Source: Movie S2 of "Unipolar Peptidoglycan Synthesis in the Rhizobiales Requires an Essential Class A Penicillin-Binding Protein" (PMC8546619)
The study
The authors delete or deplete individual peptidoglycan (cell wall) synthesis enzymes in A. tumefaciens, a rod-shaped bacterium that elongates from one pole, and examine growth, shape and wall labelling.

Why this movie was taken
To follow individual cells and their descendants while one enzyme, the class A penicillin-binding protein PBP1a, is depleted. In this strain the native pbp1a gene is deleted and the only copy is controlled by an IPTG-inducible promoter. Cells grow in ATGN minimal medium in a microfluidic device: with IPTG (PBP1a made) for 4 h, then IPTG is washed out for the rest of the movie. Single-panel phase contrast, no fluorescent marker; cells appear dark on grey. Daughter cells can be washed away by the flow. One image every 10 min, 123 frames, played at 10 frames per second. There is no printed clock or scale bar, and the wash is not marked in the frames seen; if filming began with the 4 h induction, it falls near frame 24 (unsure).

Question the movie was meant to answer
What happens to cell size, shape, growth and division over successive generations after the PBP1a inducer is removed, and do the two daughters of a division differ?

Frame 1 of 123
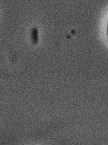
The system is a single *Agrobacterium tumefaciens* cell, whose peptidoglycan wall holds its rod shape against turgor. From other work, this bacterium lacks the MreB-guided machinery that lengthens the side walls of *E. coli* (PMC9731437). It inserts new wall at the pole created by its last division, then shifts synthesis to midcell to constrict and build two new poles. PBP1a can carry out both key steps, polymerising glycan strands and crosslinking their peptides. Since IPTG drives the only pbp1a copy, washing it out should stop new synthesis, and the existing enzyme should then be diluted by growth and lost by turnover. The experiment asks whether growth, shape and division then fail, and whether the daughter inheriting the old pole fares differently from its sister.

For now the cell is probably PBP1a-replete, if filming began with induction. It is a short, straight rod about three times as long as wide, of fairly even width and with no visible constriction, so it is probably early in its cycle. One still image cannot show which pole is growing, or that growth is under way. The two small specks nearby are too small and indistinct to call cells, leaving this rod as the clear candidate founder of the lineage.

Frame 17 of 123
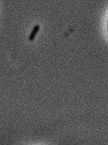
The cell has completed a division and begun another cycle, as expected if PBP1a is still being made. At 160 min this would precede the washout if filming began with induction. The founder nearly doubles in length over about 110 min at nearly constant width, then pinches near midcell. By 120 min a single rod of about the founder's starting length remains, so the cell has divided and its sister has probably been carried off by the flow. The founder's own birth was not seen, so this gives a baseline cycle of about two hours or slightly more.

One end stays almost in place while the rest of the cell swings, suggesting tethering at that pole. In other work, *A. tumefaciens* sticks by a polysaccharide adhesin at one pole (PMC4018554), and the sibling that keeps the old pole is the sessile one (PMC7003649). The retained daughter is therefore probably the old-pole cell, with growth at the free end, though without a wall label that is an inference. It is now a straight, smooth rod and has already lengthened by nearly a fifth in the 40 min since division.

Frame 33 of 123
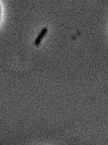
The lineage completes a second division and starts a third growth cycle at close to its earlier pace, so wall synthesis still works. The retained cell lengthens by more than half between 160 and 240 min, keeps roughly the same width and shows a waist near midcell, which is a thin neck by 250 min. By 260 min a short rod of the usual birth length remains with its anchored pole in place; the sister has left view, probably in the flow. The cycle took about 140 min. The remaining cell then grows by nearly 40% in the 60 min to 320 min, without bulging or widening.

If IPTG left near 240 min, this division fell close to the washout and the cell has had about 80 min without inducer. Normal shape and pace are expected then: PBP1a already made should persist, with division sharing it between daughters and growth diluting it further. Depletion has probably begun without yet limiting growth, though a later wash would look the same. The lost sister prevents comparison between daughters.

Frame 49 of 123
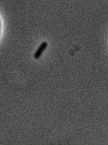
The lineage completes a third division on time, probably using PBP1a made before washout, but its retained daughter then elongates clearly more slowly. Between 320 and 370 min the rod grows by roughly a quarter and develops a waist near midcell, deep by 380 min. By 390 min only a short rod remains at the anchored end, so septal wall synthesis still works about 130 min after the previous division. The sister is again missing, probably carried away by the flow.

The daughter starts at the same length as its predecessors, yet by 480 min it has lengthened by only about a third in 90 min, where the two previous cells gained about 55%, and it shows no visible constriction. Slower elongation, not a shorter birth length, therefore explains why it lags. The rod is also about 10% wider than before, a small change close to the limit of resolution but sustained over these frames. If washout was near 240 min, about four hours of dilution may be starting to limit polar elongation; other causes of slowing cannot be excluded from one cell.

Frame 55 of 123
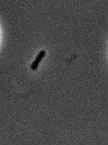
The cell keeps elongating at its reduced pace and is now starting to divide, so it can still build wall, but its cycle is running late. It gains a little under 20% in length between 480 and 540 min, about the same slow rate as in the previous 90 min. From about 530 min a shallow waist appears nearer the free pole than the exact middle, and by 540 min the shorter, free end is about 20% wider than the tethered half. With no separation 150 min after the last division, this cycle already exceeds the earlier ones of 130-140 min.

If the tethered end is the old pole, the widening lies where polar wall was most recently added. If washout was near 240 min, dilution of PBP1a over about five hours is a plausible cause, with new polar wall both slower to form and weaker against turgor, but the movie reports neither enzyme level nor wall chemistry. The off-centre waist could give unequal daughters.

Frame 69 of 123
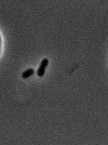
The lineage completes a fourth division, and this time the cell splits unequally while both daughters stay in view. The off-centre waist is a thin neck by 560 min and the daughters are apart by 570 min, briefly touching again at 580 min, so septal synthesis still works but the cycle has stretched to about 180 min. The daughter from the mother's free end, probably the new-pole cell, is a wide ovoid about two-thirds as long as its sister. From other work, daughters inheriting the growth pole are normally only about 12% shorter (PMC5553026), so this split looks more unequal than usual.

By 680 min both have grown by only about a quarter to a third, a time in which the founder nearly doubled, and both are wider than the mother was when young. The larger already shows a waist at a shorter length than its mother had at hers. If washout was near 240 min, falling PBP1a is probably limiting polar elongation more than division, giving short, wide cells. What keeps the smaller daughter nearby is unclear.

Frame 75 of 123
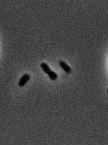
The larger, probably old-pole, sister is deepening its waist while still elongating at about half the founder's pace, so the septal machinery keeps working as polar growth lags. Between 680 and 740 min it gains only about 10% in length, but its constriction deepens. The compartment beyond the waist becomes visibly swollen, about a fifth wider than the other, which stays slimmer. At 740 min the cell swings about its slim end, so that end is probably the tethered old pole and the swelling lies on the newer-wall side. If PBP1a is running low, poorly built new wall there may be yielding to turgor and widening.

The smaller sister also grows about 10-15%, staying stout, but shows no waist 170 min after division, so the two daughters are out of step. It stays put when its sister swings away, suggesting its own surface attachment.

The third, slimmer rod is probably an arrival in the flow, since neither sister has divided and stray cells pass at 720 and 730 min.

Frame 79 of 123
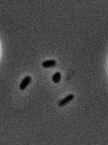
The old-pole sister completes its division, so septal wall synthesis still finishes the job although overall growth is slow. From 740 to 770 min the constriction narrows to a thin neck while the cell gains about 12% in length, somewhat faster than before it pinched, so much of the late gain may be the two new poles being built at the septum. By 780 min the daughters are apart. That cycle lasted about 210 min, again longer than the one before. From other work, losing FtsW or both PBP3a and PBP3b disturbs septal wall synthesis (PMC8416486), so enzymes other than PBP1a may be why division tolerates its loss better than polar growth does.

The daughters differ in shape from birth. The slimmer one swings about its outer end, consistent with a tethered old pole, and remains a short rod. The new-pole daughter is a stubby ovoid, about four-fifths as long but some 15% wider, so the earlier swelling has passed to it. Weak new wall yielding to turgor remains a plausible but untested cause.

The smaller cousin lengthens by only about 7% and still shows no waist 210 min after birth. The slim visitor, by contrast, lengthens by over a fifth in these 40 min while it keeps shifting.

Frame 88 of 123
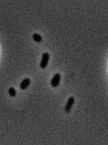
The smaller cousin, probably a new-pole cell, finally divides, so it was delayed rather than blocked. A waist appears by 810 min, narrows to a neck by 840 min and separates by 850 min, while the cell lengthens about twice as fast as before it pinched. Its cycle of about 280 min far exceeds its sister's 210 min, so the two daughters differ in timing as well as shape. A delay in the growth-pole daughter is normal in direction (PMC5553026), but both cycles are long. It leaves two stout ovoids, the outer one about 70% as long and nearly round, so cells are born shorter with each division.

The latest pair grows without constricting: the stubby daughter by about a quarter while staying wide, its slimmer sister by about a fifth.

The slim visitor elongates by over 60% in 80 min at nearly constant width and has a waist at 860 min; by 870 min only a short rod remains there. Its vigour argues against general starvation and suggests it retains or makes more PBP1a for now, though its history is unknown. The new ovoid beyond the tethered sister is probably another arrival, since it is shorter and wider than the visitor's lost half should be.

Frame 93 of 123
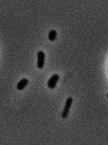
The lineage is in a slow growth phase with no divisions, while the slim visitor beside it elongates freely, so the defect belongs to these cells rather than to the medium. From 870 to 920 min the tethered old-pole sister and its stouter new-pole sister lengthen by only about 5-10%. Neither has a clear waist 140 min after birth, already as long as a whole early cycle. The stout sister stays broader at one end, so its abnormal width is not being corrected as it grows.

The visitor's retained daughter lengthens by nearly 40% at nearly constant width, matching the founder's early pace. If it belongs to the same strain, it may have kept more PBP1a or have leakier expression, but both are guesses.

The cousin's smaller daughter has left its place by 880 min, probably washed away, which ends comparison of that pair; the remaining ovoid grows about as slowly as the two sisters. Two ovoids lie beyond the tethered sister at 880 min and only one from 890 min, so the one that stays cannot be assigned to a lineage.

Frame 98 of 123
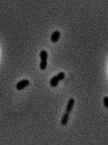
The two sisters born at 780 min now switch into division, and their lengthening picks up as they do: about 13% and 18% in 50 min, roughly twice the rate of the preceding phase. In these slow-growing cells, much of the length gained therefore coincides with septal wall building, although reshaping at the waist may contribute. The stout, probably new-pole sister notches by about 940-950 min and has an obvious constriction by 970 min. Its slim old-pole sister shows a clear waist only from about 960 min. At 190 min of age neither has separated. The new-pole cell is slightly ahead here, so the long delay of the earlier cousin was not a fixed property of new-pole daughters.

The stout cell's waist divides a broad compartment from a narrower, shorter one. Its sister's halves are matched in length, but the free half is already slightly wider. The width defect is therefore local and will probably pass to one daughter, perhaps because the narrower end is wall made differently or later.

The remaining cousin lengthens by only about 6% without a waist. The slim visitor gains nearly 30% and constricts deeply about 100 min after its last division, so the medium still supports a near-normal cycle.

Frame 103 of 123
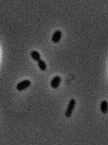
The new-pole sister completes its division while its old-pole sister still hangs by a neck, so septal synthesis keeps working in this depleted lineage, only late. The stout cell separates by 1000 min, about 220 min after birth. Its narrower end becomes a small, nearly round daughter, gone by 1010 min, probably in the flow. The broad compartment stays behind as an ovoid, so the abnormal width is retained by one daughter.

The old-pole sister lengthens by about 17% as its waist thins to a narrow neck, but its halves remain joined at 1020 min, 240 min after birth. It swings about its inner, probably tethered, old pole, and the free compartment stays the wider of the two. That repeats its mother's pattern and fits weak wall on the newer side, though this remains a guess.

The cousin gains only about 7% and shows no waist at 170 min of age. The visitor divides by 980 min, about 110 min after its last division, and its retained daughter grows roughly 20% in 40 min, staying slim.

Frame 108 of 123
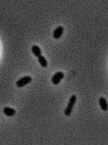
The old-pole sister is now slow at the last step of division, parting its daughters, rather than at placing or pinching the septum. Its neck is thinnest at about 1040-1060 min, as thin as other necks that parted within 10-20 min, yet its halves are still joined at 1070 min, 290 min after birth, and the neck has thinned no further. The whole pair lengthens by about 9% meanwhile, so wall synthesis has not stopped. The final split needs septal wall closed and then cut by hydrolases; either could be lagging, and phase contrast cannot show whether the cytoplasms are already separate.

The stout ovoid nearest the visitor gains roughly 14%, and a slight notch nearer one pole appears by 1070 min, hinting at another unequal division. The other two neighbours lengthen by about 6-7%.

The visitor stays slim and adds about 15%, clearly less briskly than its mother did at the same age, without a deep waist 90 min after birth. A short, stout cell arriving at about 1050 min hints that the shape defect is not confined to this lineage, though its history is unknown.

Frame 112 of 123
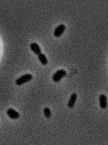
The old-pole sister still cannot part its daughters, yet the pair goes on growing slowly, so the block looks local to separation rather than a general arrest. At 1110 min, 330 min after birth, the neck still holds and has not thinned, while the outer compartment lengthens by perhaps 10%; it stays the wider half, though the two are about equal in length. If the cytoplasms are already sealed, these are two cells growing at their own rates and held by uncut septal wall, but phase contrast cannot confirm that.

The stout ovoid nearest the visitor gains about 7%, and its off-centre notch barely deepens in these 40 min. The cousin lengthens by about 10% and the uppermost ovoid by about 6%, neither with a clear waist.

The slim visitor shows a clear waist at 1090-1100 min and has divided by 1110 min, about 130 min after its last division, against 110 min before. It splits at a shorter length than previously and its lengthening has slowed by about a third. The small ovoid nearby is probably its daughter, since the constricted end was similarly short: about two-thirds the length of its sister, much like the first unequal division of the main lineage. The visitor may thus be entering the same decline later.

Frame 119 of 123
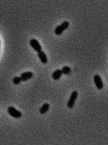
Division is proceeding across several neighbours, so septal synthesis is still active after many hours that were probably without inducer. The stout ovoid nearest the visitor, only creeping until 1110 min, now takes its off-centre notch to a thin neck by 1180 min. Its cousin across from it, the delayed ovoid born at 850 min, shows a waist by about 1140 min and a narrow neck by 1170 min, and the uppermost ovoid gains a shallower waist. As they pinch, these three lengthen by about 36%, 20% and 22% in 70 min, two to three times their earlier rates in the first and last, so their growth is tied closely to septation. The first two each mark off a small, rounded compartment. Probably too little polar wall was added before the septum formed, but phase contrast cannot show this.

The old-pole sister is the exception: its halves remain joined 400 min after birth, while the pair lengthens by another 10%, mostly in the wide outer half, which still fits failed separation rather than arrested growth.

The visitor lengthens by only about 20% in 70 min, less briskly than in its earlier cycles, and is now wider than it was, so the contrast with the lineage is narrowing.

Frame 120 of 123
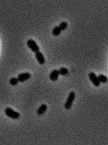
Constriction is now moving fastest in the uppermost ovoid, so the septal machinery can still pinch quickly once it is engaged. In the 10 min to 1190 min its waist narrows by about a fifth while total length rises by only about 4%, marking off a compact, rounded compartment from a larger one. That lengthening is small, but it continues a rate well above the one before the waist formed, so inward wall building and the gain in length go together, as in the two neighbours that pinched before it.

Those two stay joined by thin necks. In the one nearest the visitor, the broad half has pivoted slightly against its small partner, which would suit a narrow, flexible link, though this is a small change. The old-pole sister is also still unseparated, 410 min after birth, with no further thinning of its neck.

The slim visitor does not measurably change. The ovoid now touching the outlying cell is probably an arrival, since that cell has not shortened.

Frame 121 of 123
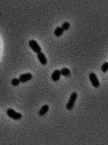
The dividing cells keep closing their septa and still lengthen slightly, so wall building at the division site continues to carry most visible change. In the uppermost ovoid the neck narrows further by 1200 min while the cell gains another few per cent in length, leaving two compact, rounded compartments. It has gone from a shallow waist to a thin neck in about 20 min, so late constriction can still be quick in cells probably many hours without inducer.

The two neighbours that pinched earlier stay linked to their small round partners, and the old-pole sister is still unseparated 420 min after birth. Final parting therefore may be the slow step, although only the old-pole sister has been held up for long; the others have had thin necks for little more than 20 min.

The ovoid beside the outlying cell is no longer touching it, and that cell keeps its smooth outline and has not shortened. This supports a passing contact rather than a division; the cell now at the edge may be the same one. The slim visitor does not measurably change.

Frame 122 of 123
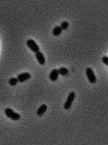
No cell completes a division in these 10 min. The three recently constricted cells and the old-pole sister, now 430 min old, all stay paired at 1210 min, with length gains of only about 1-2%, near the limit of measurement. The cousin's neck is now the thinnest, and a stout, bent cell of unknown history begins to notch, so septation is still being started as well as finished. Closing the septum was quick in the uppermost ovoid, but parting did not follow at once, which again fits final separation as a slower step. Each pair keeps its arrangement as the field shifts together, so the halves are probably still joined by uncut septal wall, although phase contrast cannot tell a wall link from simple contact.

The slim visitor perhaps shows a faint midcell waist about 100 min after its last division, near the limit of resolution. It has lengthened by only about a quarter in that time, where its predecessors gained 60-80% in a cycle, so it no longer keeps the early pace. The outlying cell moves relative to its neighbours and keeps a smooth outline, so it is probably loosely attached and nudged by flow.

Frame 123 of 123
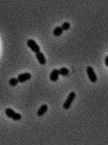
The lineage ends the movie still dividing without finishing: the three recently constricted cells and the old-pole sister, now 440 min old, all remain paired at 1220 min. Growth has not stopped, since over the last 40 min the cousin and the uppermost ovoid lengthen by about 10% and the old-pole pair by about 5%, though a single 10 min step is near the limit of measurement. Uncut septal wall probably still holds the pairs, though simple contact cannot be ruled out. The slim visitor shows no clearer waist, so the faint one at 1210 min is not confirmed. A bent neighbour of uncertain history has a sharper notch.

Over the whole movie, cells go from roughly 130-140 min cycles as slim rods to shorter, stouter cells that lengthen slowly, still pinch, and often divide unequally. If IPTG left near 240 min, this fits PBP1a being needed mainly for polar elongation, with other enzymes sustaining septation. The slim visitor slows and widens in its last two cycles, as if following the same course later. Sisters differed in shape and timing, but which was slower varied, so pole age alone does not explain it.

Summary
*A. tumefaciens* keeps its rod shape by adding peptidoglycan at the new pole, then at midcell to divide. PBP1a, a bifunctional wall synthase, was under IPTG control. During the first 390 min, the founder's lineage behaved as smooth, slim rods dividing by 120, 260 and 390 min, each nearly doubling in length. The next cell started at the same length but elongated about 40% more slowly and swelled at its free end; it divided unequally by 570 min. Later cycles took about 210-280 min. Cells lengthened little before pinching and faster once they pinched, and some compartments became rounded or swollen. Septal constriction continued to the end. At 1220 min several pairs remained joined, including one cell unseparated 440 min after birth.

If IPTG left near 240 min, the delay fits stored PBP1a being diluted by growth and turnover. The likely reading is that low PBP1a limits polar elongation first, while other enzymes keep building septa. In other work, PBP1a depletion shortens cells and blocks wall insertion at the growth pole (PMC9731437). A slim neighbour kept elongating at the founder's pace until about 970 min in the same medium, which argues against simple starvation.

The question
Partly answered. After the probable washout, cells grew more slowly, became wider, divided later and were mostly shorter at division, but kept constricting (frames 40-69, 93, 119-123). The change took more than one generation to appear.

Sisters did differ. The pair born by 570 min had unequal sizes, the smaller two-thirds as long where about 12% shorter is usual (PMC5553026), and divided by about 780 and 850 min (frames 58-86). In the next pair, the stout sister divided at about 1000 min while the slim one stayed joined (frames 98-123). The slower sister was not consistently the probable new-pole cell. Pole identity is inferred, the early sisters were lost, the washout is unmarked, and no uninduced-versus-induced control is shown, so cause and pole dependence remain open.

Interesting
1. Parting may fail separately from constriction. The old-pole sister's neck was thinnest near 1040-1060 min, then thinned no further, while both halves grew, the outer more, until each was about as long as a newborn founder cell. Septal wall may be poorly cut or incompletely closed. Joining is clear; cause is uncertain, and one cell is extreme. Test with membrane dye, cytoplasmic GFP bleaching and amidase reporters.

2. Swelling was local, began at the free end by 540 min and passed to one daughter (740-780 min, again around 1000 min). New wall may be weaker or differently crosslinked. In the same paper's faropenem movie, wild-type cells swell at the growth pole. Moderately sure of the shape, unsure of the cause. Test with pulse-chase fluorescent D-amino acids, osmotic shifts and muropeptide analysis.

3. A slim visitor kept cycles of about 110-130 min until 1110 min beside stout cells, then slowed to about a third of its early rate, widened and split unequally, repeating the lineage's decline some nine hours later. Delayed dilution of a larger PBP1a store explains this more simply than a stable suppressor, but its history is unknown. Test with functional tagged PBP1a in tracked cells.

